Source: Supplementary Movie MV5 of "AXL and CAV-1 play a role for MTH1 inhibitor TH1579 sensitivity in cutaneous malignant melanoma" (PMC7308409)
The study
The authors work with human melanoma cell lines. MTH1 removes oxidised nucleotides before they enter DNA. They block it with an inhibitor or lower it with a doxycycline-inducible shRNA, then test what happens to the cells, including their passage through mitosis.

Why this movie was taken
The text cites MV5 and MV6 with the time-lapse of A375VR4, a vemurafenib-resistant subline of A375 (BRAF mutant), in the MTH1 knockdown experiment. Conditions there were doxycycline-induced MTH1 shRNA, doxycycline with a non-targeting shRNA, and MTH1 shRNA without doxycycline. The caption does not say which condition this file shows, so it may be a control or the knockdown; the cell line is inferred from the citation. Single greyscale panel, probably histone H2B-GFP, which marks chromatin. The printed counter runs from 000 to 1120 over 113 frames, 10 units per frame; the units are probably minutes but not stated. No scale bar.

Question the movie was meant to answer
How do the cells go through mitosis in this condition, how long does each division take, and what becomes of the cells?

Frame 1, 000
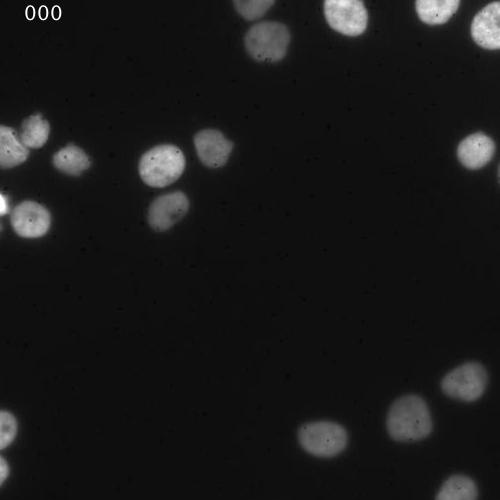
These are human melanoma cells, probably A375VR4, seen only through their chromatin, which is probably marked by H2B-GFP; cytoplasm, spindle and membranes are invisible. In a normal division, chromatin condenses, the chromosomes line up on the spindle as a plate, and sister chromatids separate once every kinetochore is attached and the spindle checkpoint is satisfied. Two daughter nuclei then decondense. MTH1 clears oxidised nucleotides such as 8-oxo-dGTP so that they are not built into DNA, and the study asks whether losing it also disturbs mitosis. Whether MTH1 is depleted in this file is unknown, so the cells' behaviour has to be read without assuming it.

At the start, nearly all of the roughly twenty sparsely spread cells are in interphase: their chromatin is decondensed and fills smooth, oval nuclei, and none of the fully visible cells has a metaphase plate or separating chromatids. Brightness differs between nuclei, probably mostly through reporter expression. Two small neighbouring nuclei have ragged, knobbly outlines, which could mean recent exit from mitosis, perhaps an imperfect one, or an existing nuclear shape defect. One very bright, compact chromatin mass is cut off by the field edge and could be mitotic or dying.

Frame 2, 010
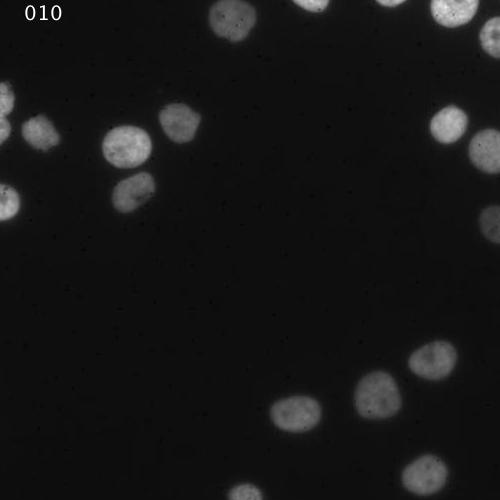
All the cells that can be followed stay in interphase over this step. Their chromatin remains decondensed inside intact, oval nuclei, and none has condensed, formed a plate or separated chromatids. Nearly all nuclei are displaced together by a similar amount, so this is a shift of the field rather than coordinated migration; the small differences left over are what slow crawling and nuclear turning could give.

The knobbly nucleus still fully in view keeps its lobed outline and is at most slightly fuller. A nucleus re-expanding after mitosis should gradually enlarge and smooth out, whereas a standing shape defect should persist; one step cannot separate these. The dark area at the side of one nucleus in the group of three also persists, probably a nucleolus or a fold where there is little chromatin.

The very bright, compact mass has left the field, so whether it was dividing or dying cannot be resolved.

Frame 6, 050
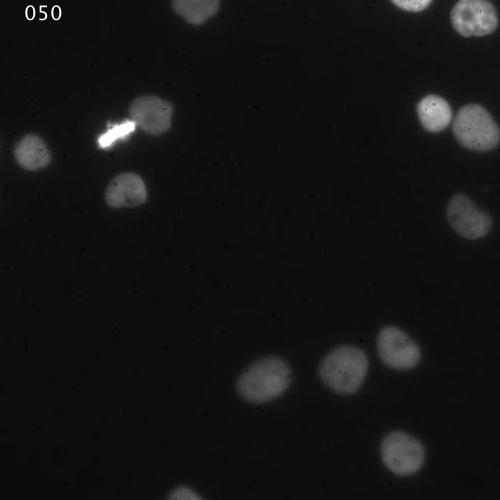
One cell, the brightest of the group of three, has entered mitosis and built a metaphase plate. At clock 020 its nucleus still looks like interphase; by 030 its chromatin is granular throughout an intact oval outline, as in prophase. By 040 the outline is gone and the chromosomes form a compact, irregular cluster, so the nuclear envelope probably broke down between 030 and 040, letting microtubules reach the kinetochores. By 050 they form a narrow bar, a plate seen edge-on, so most chromosomes have congressed within about 10–20 units of breakdown. That argues against a gross alignment defect in this cell. A little chromatin projects from one face, possibly chromosomes not yet aligned. The chromatids have not separated, so whether the checkpoint is satisfied remains open.

The other trackable cells stay in interphase. The knobbly nucleus has become rounder and smoother without clearly enlarging, which weakens the idea of a fixed shape defect and only partly supports recent mitotic exit.

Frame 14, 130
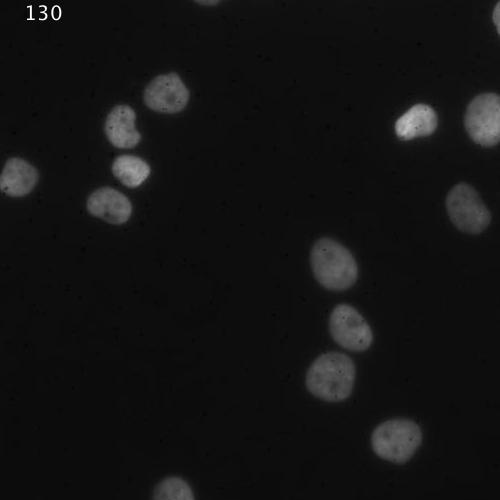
The metaphase cell has completed chromosome segregation and its two daughters are returning to interphase. At clock 060 its chromatin is a broad, knobbly oval, probably the plate turned to face us as the spindle rotates; a loosened plate or early anaphase is also possible. By 070 there are two well-separated masses, so anaphase began between 050 and 070, about 10–40 units after envelope breakdown. If the units are minutes, that is no prolonged checkpoint arrest. Cohesin cleavage by separase would have released the chromatids once the checkpoint was satisfied.

Both daughters then decondense: their chromatin dims and spreads into smooth-edged nuclei by 130. One stays smaller and brighter, perhaps from slower expansion or a different orientation, but its total chromatin signal equals its sister's to within about 1%, so it is more compact rather than richer in chromatin. The other is indented, a shape common after mitosis. No bridge, laggard or micronucleus is visible, although brief or small defects could be missed. The daughters also draw closer together, probably as they respread.

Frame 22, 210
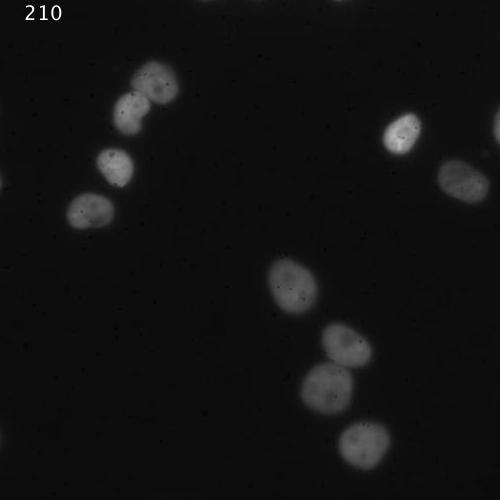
The two daughters continue their return to interphase. The smaller one no longer stands out: its chromatin dims almost to its sister's level as its nucleus rounds out slightly. That fits late decondensation and favours slower expansion over a lasting defect, although a change in orientation or focus could contribute. Its sister keeps its deep side indentation throughout, so this shape outlasts chromatin decondensation. It may mark where the centrosome and cytoskeleton press on the nucleus, or be left over from how the envelope reformed. Both remain single, intact nuclei, with no detectable micronucleus or fragmentation.

No other fully visible cell enters mitosis or dies. The brightest nucleus elsewhere turns but keeps a smooth, intact outline, so its brightness is not evidence of mitotic condensation. The cells move in different directions, several leaving the field while others bring their nuclei close together, which indicates individual crawling rather than just a shift of the field. The daughters also move slightly apart, ending their earlier approach.

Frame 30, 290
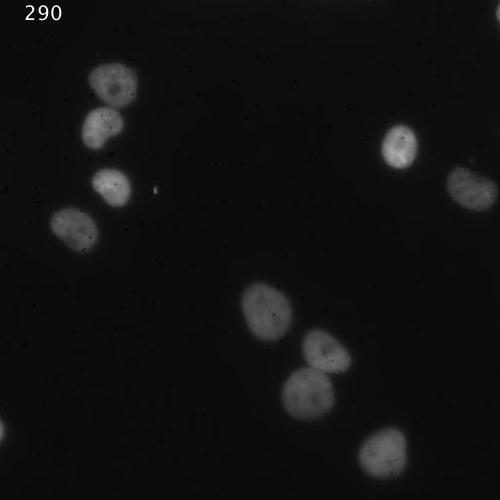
The two daughters stay in interphase, now at least 210 units after their chromatids separated, with no sign of death or re-entry into mitosis. Their chromatin remains evenly spread in single, smooth-edged nuclei. The indented daughter turns so that its notch faces a new way, yet the notch persists. That makes it a feature of the nucleus rather than of one viewing angle, and argues against a contour that smooths out soon after the envelope re-forms. A centrosome or cytoskeletal pressure could still hold it, but neither is visible.

No other fully visible cell condenses its chromatin, so the single division remains the only one followed from start to finish. The lowest cell crawls away from its group while others shift and turn, so the cells remain motile. A faint spot near the dim nucleus beyond the brightest one could be a micronucleus, but is too weak to call; the small bright speck near the daughters appears abruptly and unattached, so it is not evidence of one.

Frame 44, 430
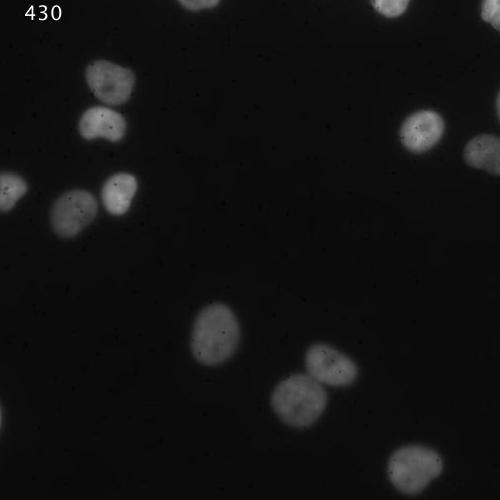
Both daughters remain in interphase, at least 350 units after their chromatids separated, with single nuclei, decondensed chromatin and no sign of death. The daughter that had been smooth now develops its own side indentation: it appears around 340, is deepest near 360 and becomes shallower by 430. A turning nucleus could have brought a hidden notch into view, but the chromatin outline may really be bending as the cytoskeleton or centrosome presses on it. Its sister stays notched while turning. If the new notch is real, nuclear indentation can arise and ease well after division, so it need not be left over from mitosis.

No fully visible cell condenses its chromatin, so the mitotic count stays at one. The brightest interphase nucleus broadens and dims slightly, probably by flattening or growing. In the lower group, the largest elongated nucleus moves away from its two neighbours, which stay together, while other cells enter at the edges, so crawling continues.

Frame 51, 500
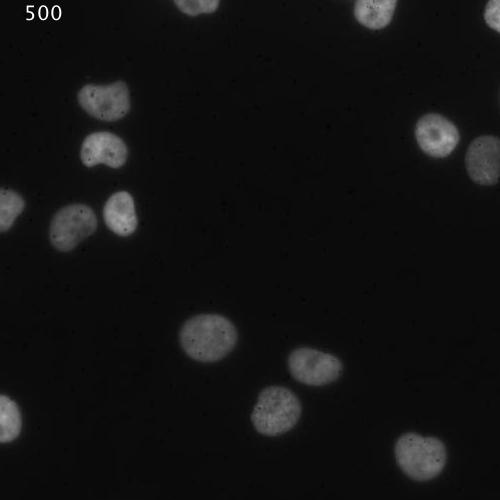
One cell may be preparing to divide again: the large round nucleus of the lower pair contracts, moves off its neighbour, and by 500 its chromatin is evenly granular inside an intact outline. The first dividing cell looked similar just before envelope breakdown, so this is probably prophase. The image is slightly sharper at 500, but nearby nuclei do not become as granular. Chromosome condensation is not yet certain, and the completed mitotic count stays at one.

Both daughters remain in interphase at least 420 units after segregation. The second daughter's indentation fades to a flattened side, confirming a reversible outline, while its sister keeps its notch. The dim nucleus beside that sister, from a cell not seen dividing, gradually becomes concave along one edge as the two separate. This supports ongoing nuclear bending or turning, perhaps under cytoskeletal load, rather than a mark left only by mitosis. No fully visible cell dies.

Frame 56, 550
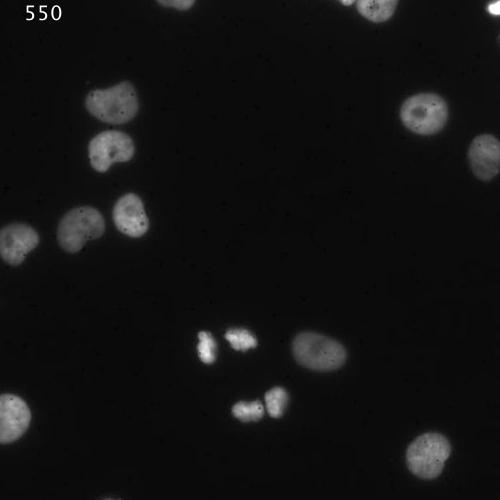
Two neighbouring cells pass through mitosis almost together, confirming the prophase call at 500 and bringing the count of completed segregations to three. In the lower cell, chromosomes form a ring around a clear centre by 510, typical of prometaphase chromosomes arranged around the young spindle. They gather into a ragged plate by 520, and their chromatids are apart by 530. The larger nucleus beside it still looks like interphase at 500, has thread-like chromatin and a broken outline at 510, a tight plate at 520 and early anaphase at 530. Breakdown to anaphase therefore takes under 30 units in both, suggesting prompt checkpoint satisfaction.

Chromatin still extending between the separating sets at 530, probably trailing arms, has cleared by 540, with no detectable bridge or laggard. By 550 the daughter masses are broadening and dimming as telophase proceeds. Near-synchrony could mean these cells are sisters, but no shared birth was seen.

A third cell at the field edge has separate condensed chromosomes by 520 and a compact mass at 530–540. At 550 a smooth-edged mass lies away from that site, as one of two segregated sets would, but too little is in view to settle it. The first division's daughters remain in interphase.

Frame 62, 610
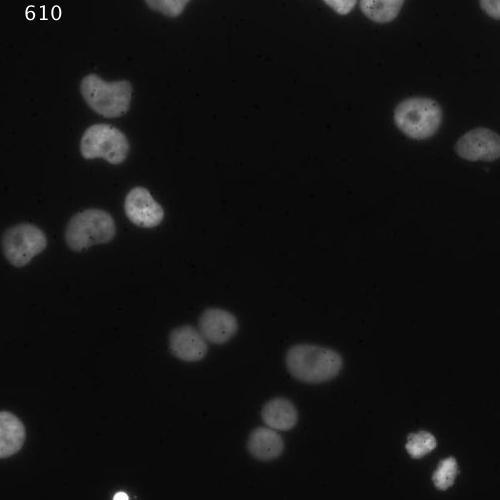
A fourth followed cell, at the lower edge of the group, completes chromosome segregation promptly. Its finely granular nucleus at 550 becomes discrete condensed chromosomes by 560, a narrow plate by 570 and a broad, knobbly mass at 580. Chromatids are apart by 590, so breakdown to anaphase takes roughly 20–40 units. In the first division the same broadening also came just before separation, so it fits a turned plate or the first loosening of anaphase better than lost alignment. By 610 both daughters are decondensing, with no detectable bridge or laggard.

The four daughters of the paired divisions return to interphase: their chromatin dims and spreads into single, round, smooth nuclei, the lower pair first. Both pairs end side by side, probably through spindle disassembly and respreading. None is deeply notched, so indentation does not invariably follow division.

The condensed cell at the upper edge has probably segregated too: at 560 a smooth bar lies apart from a second bright mass at the field edge, and both are dimmer by 580, although most of the division is out of view. At the lower edge, an intensely bright mass, first glimpsed near 560 and joined by detached specks by 590, is a cut-off sphere at 610. This suggests death by apoptosis, but mitosis cannot be excluded.

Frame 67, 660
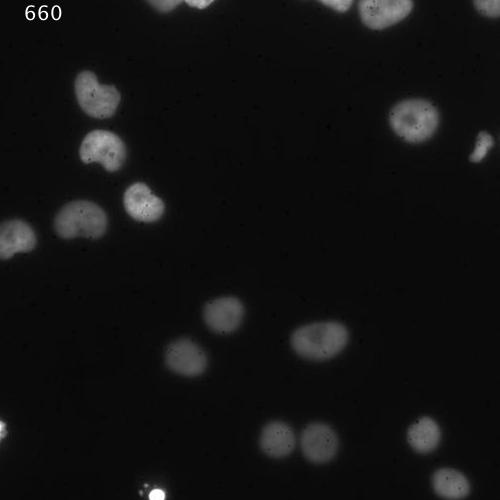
A fifth cell, at the edge of the field, probably goes from interphase-like chromatin to segregation within about 40 units. Its nucleus is intact at 610, has become loose condensed chromosomes by 620 and a narrow plate by 630, then looks broad and knobbly at 640, again like a turned plate or the start of anaphase. The single shorter bar at 650, dimmer and smoother by 660, is probably one daughter set entering telophase with its sister out of view, so clean segregation cannot be checked.

The fourth division's daughters enlarge, dim and round out as their chromatin decondenses. Both pairs from the synchronous divisions stay single and smooth; the upper sisters move apart while the lower two swing around each other.

The intensely bright sphere stays compact for 50 units with detached specks around it, and never forms a plate, which strengthens apoptosis over mitosis. Its origin was off-field, so nothing links this death to a failed division. Across the field from the fifth cell, a cut-off nucleus that still has an intact outline at 640 shows bright, ragged chromatin at 650 and a compact mass at 660, so it has probably entered mitosis, mostly out of view.

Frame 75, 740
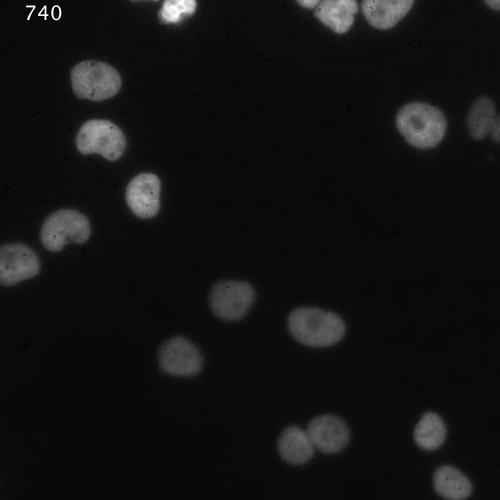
The fifth dividing cell completes mitotic exit. Its compact chromatin bar is still condensed at 670, then spreads and dims into a smooth oval nucleus by about 700, when a second nucleus appears beside it at the field edge. The second is probably its sister, which supports calling this a fifth segregation, though the cut-off view cannot exclude a small defect. The other recent daughters stay single and in interphase; the lower sisters end up touching.

Nuclear indentation proves reversible again. The uppermost notched nucleus fills out to a smooth oval within about 40–80 units, while the dim nucleus near the first division's daughters becomes more deeply notched. Both have decondensed chromatin, so turning or cytoskeletal load fits better than mitotic damage.

The cell that condensed across the field at 650 shows only a bright, compact edge until about 710, then leaves view, so its segregation cannot be checked. A different, very bright nucleus enters at the upper edge and is lobed from 690 to 740, with mottled chromatin but no separate chromosomes or plate. A misshapen interphase nucleus with strong reporter expression fits as well as mitosis or death. The probable apoptotic sphere leaves the field without having resumed a nuclear form.

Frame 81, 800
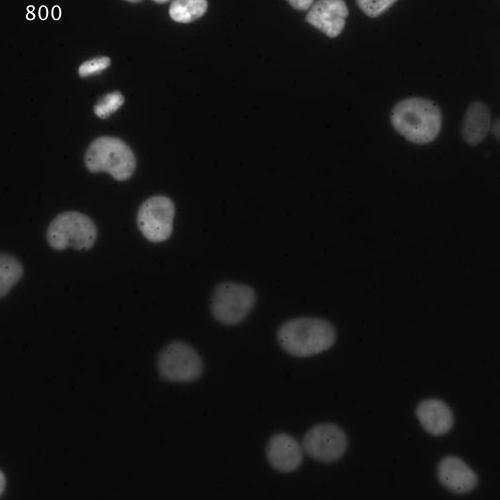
A sixth cell divides, promptly and with clean-looking segregation. This is the uppermost cell, whose notched nucleus had just filled out to an oval, so that smoothing may partly have been rounding before mitosis rather than only the turning or cytoskeletal load I favoured. Its chromatin is granular inside an intact outline at 750. By 760 the envelope has probably broken down: many chromosomes lie on a forming plate, with others scattered mainly on one side. These have joined a tight plate by 770, which persists at 780 while tilting slightly, and the chromatids are apart by 790. Breakdown to anaphase therefore takes about 20–40 units, again suggesting prompt checkpoint satisfaction. By 800 both sets dim and broaden in telophase, with no detectable bridge or laggard, and their total chromatin signals agree to within a few per cent.

The very bright, lobed nucleus at the upper edge does not dim, but its outline becomes smoother and it never forms a plate. That favours an interphase nucleus with strong reporter expression over mitosis or death. The other followed cells stay in interphase; the dim notched nucleus deepens, then partly opens its indentation.

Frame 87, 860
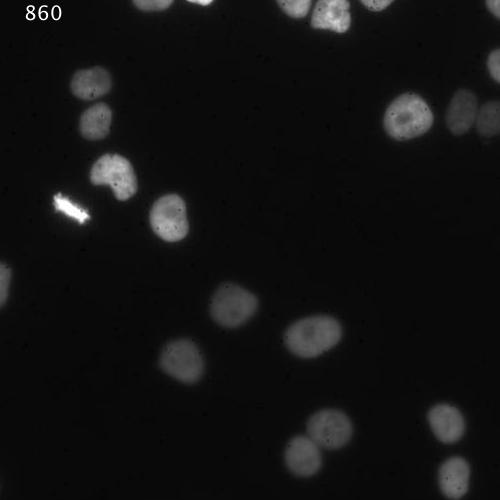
A seventh followed cell, apparently the dim notched one beside the first division's daughters, enters mitosis and builds a metaphase plate. Its nucleus is still interphase-like at 830. By 840 its chromatin has condensed into separate chromosomes that keep the notched outline, so the envelope has either just broken down or is about to. By 850 most chromosomes are in a rough plate, with a few small pieces beside it; these are no longer separate by 860, when the plate is compact and edge-on. Congression therefore takes roughly 10–30 units. The deep notch did not prevent entry or alignment, although anaphase, and so checkpoint satisfaction, is still to come. The notch could have been where centrosomes sat before breakdown, but they are unlabelled.

The sixth division's daughters decondense into single, dimmer, larger nuclei, the upper one first, with no detectable micronucleus. The first division's daughters remain in interphase at least 780 units after segregation, and no fully visible cell dies.

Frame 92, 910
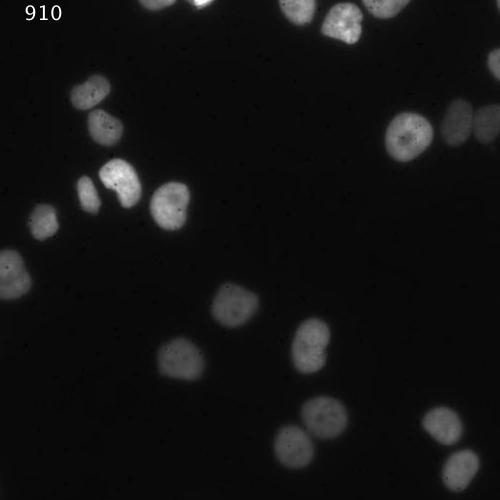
The seventh dividing cell satisfies its spindle checkpoint and segregates its chromatids. Its tight plate at 860 becomes ragged and broader at 870, through tilting or the first loosening of anaphase, and two sets are apart by 880. Breakdown to anaphase therefore takes about 10–50 units, in line with the other divisions. The sets move further apart until 890, probably by spindle elongation, then hardly separate more. Arms still trailing from the lower set at 880 are drawn in as it compacts, and no bridge, laggard or micronucleus is detectable. By 910 both daughters have dimmer, smooth-edged chromatin. The one beside the notched nucleus is narrower and brighter, perhaps seen edge-on or expanding more slowly.

One sixth-division daughter becomes bean-shaped, and the elongated nucleus in the lower group turns and gains a side notch, so indentation again arises in interphase. The very bright, lobed nucleus at the upper edge is largely out of view. A different, angular nucleus comes further into view there, with coarse bright foci and steady brightness, which reads as a misshapen interphase nucleus. The first division's daughters remain in interphase at least 830 units after segregation.

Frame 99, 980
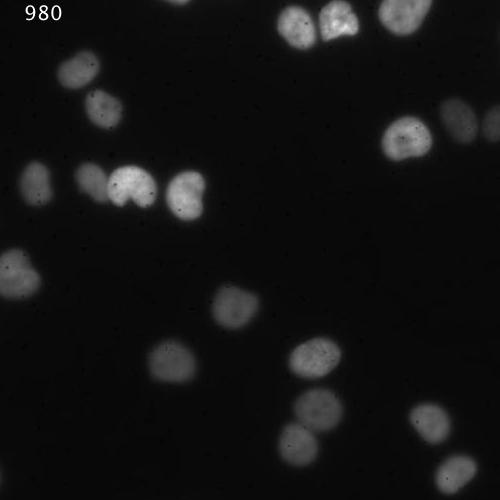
The seventh division's daughters complete their return to interphase. The narrow daughter beside the notched nucleus widens and dims over about 30 units, almost matching its sister by 940, which favours slower expansion, though turning could contribute. It then comes to lie against the notched nucleus, probably as the cell respreads. Both daughters form single, smooth-edged nuclei with no detectable micronucleus, so this segregation still looks clean.

Indentation keeps changing in interphase nuclei. The first division's notched daughter turns and its cleft narrows, while its sister's side notch reappears and deepens, at least 900 units after segregation. The elongated nucleus in the lower group loses its notch by 920, and the large round nucleus near the dim pair flattens along one edge by 980. Such reversible bending or turning fits cytoskeletal load better than lasting mitotic damage.

The angular nucleus at the upper edge, now almost fully in view, keeps its corners and bright foci in interphase, so this one shape defect is lasting. No fully visible cell divides or dies; the elongated nucleus looks slightly granular at 980, too weak a sign to call prophase.

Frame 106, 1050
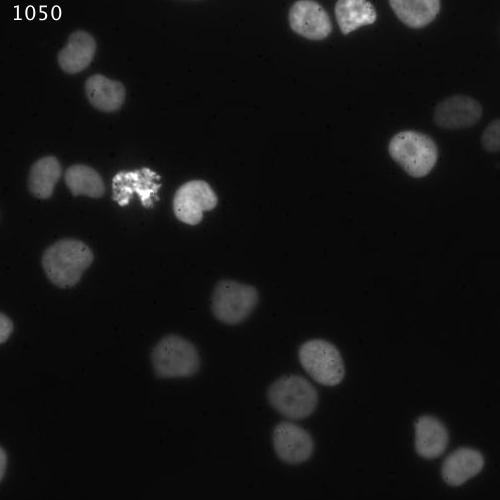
One daughter of the first division, the notched one, enters mitosis again, the first cell followed from its own birth to its next division. Its chromatin still looks like interphase at 1040, but by 1050 it has condensed into bright, separate chromosomes that keep the notched arch, so the envelope has just broken down or is about to. Its chromatids separated from its sister's between 050 and 070, so about 970–1000 units passed before this entry, roughly 16–17 hours if the units are minutes. Its total chromatin signal has more than doubled since birth, as expected if it copied its DNA and packed the new copy with labelled histone. Its first mitosis therefore caused no lasting cell-cycle arrest. As in the seventh division, a deep notch did not block entry; alignment and segregation are still to come.

Its sister remains in interphase while its own notch deepens, so the two are not exactly in step. The lobed nucleus entering from the side smooths out, again showing reversible indentation. The elongated nucleus stays in interphase, so its earlier granularity did not herald prompt mitosis. No fully visible cell dies.

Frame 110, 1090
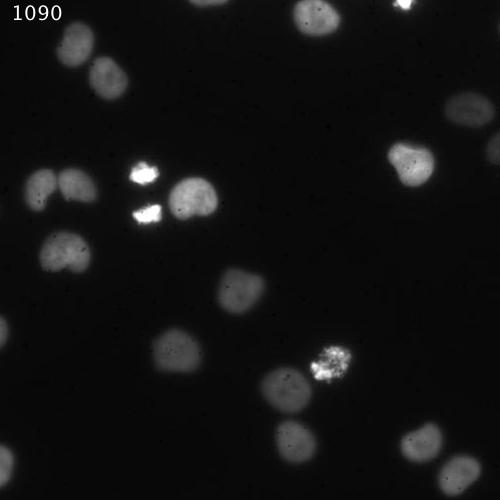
The cell that began its second followed mitosis satisfies the spindle checkpoint and segregates its chromatids, the eighth followed segregation. Its notched arch of chromosomes gathers by 1060 into an irregular plate with a few arms or chromosomes projecting, which is tight by 1070 and still intact at 1080. By 1090 two compact sets are well apart, with no detectable bridge or laggard. Breakdown to anaphase takes about 20–50 units, so neither its earlier division nor its notch led to a long arrest here. Its sister remains in interphase, its notch shallower as the nucleus turns.

A cell in the lower group, probably the elongated one, enters mitosis: its nucleus is finely granular but intact at 1080 and has become separate condensed chromosomes by 1090, so its envelope has probably broken down. At the upper edge, another cell goes from interphase at 1060 to condensed chromosomes at 1070 and a compact mass by 1080, its outcome hidden by cropping. The angular nucleus beside it keeps its coarse foci and does not brighten before leaving view, so nothing shows it entering mitosis.

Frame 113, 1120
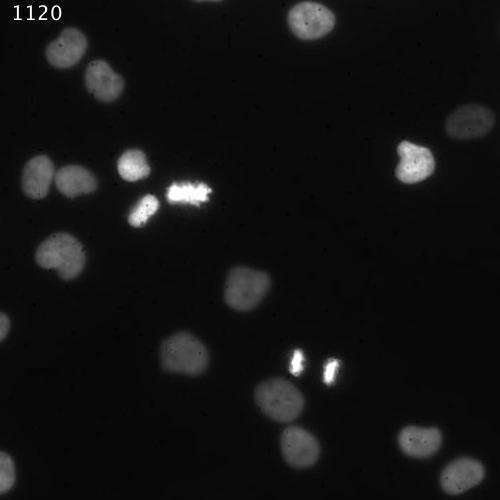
The first division's other daughter now enters mitosis too, about 50 units after its sister. Its chromatin is still interphase-like at 1090, becomes separate chromosomes in a notched arch by 1100, forms a ring-like cluster by 1110 and is a ragged-edged plate by 1120. Its cycle, from segregation to entry, took about 1020–1050 units, over which its total chromatin signal doubled. The sisters' close timing supports sisterhood as an explanation for near-synchronous pairs. Its segregation lies beyond the movie.

The lower-group cell completes the ninth followed segregation: a plate forms by 1100, tightens by 1110, and two sets are apart by 1120, roughly 20–40 units after breakdown, with no detectable bridge. The eighth division's daughters decondense into smooth nuclei, the upper one faster. The brightest interphase nucleus shrinks by about a fifth and brightens while its total signal hardly changes, so it is compacting, perhaps before mitosis, but no chromosomes are visible.

The movie thus ends with prompt divisions, both first daughters cycling again, and only one probable death, of unknown origin. Subtle damage and the MTH1 condition remain unresolved.

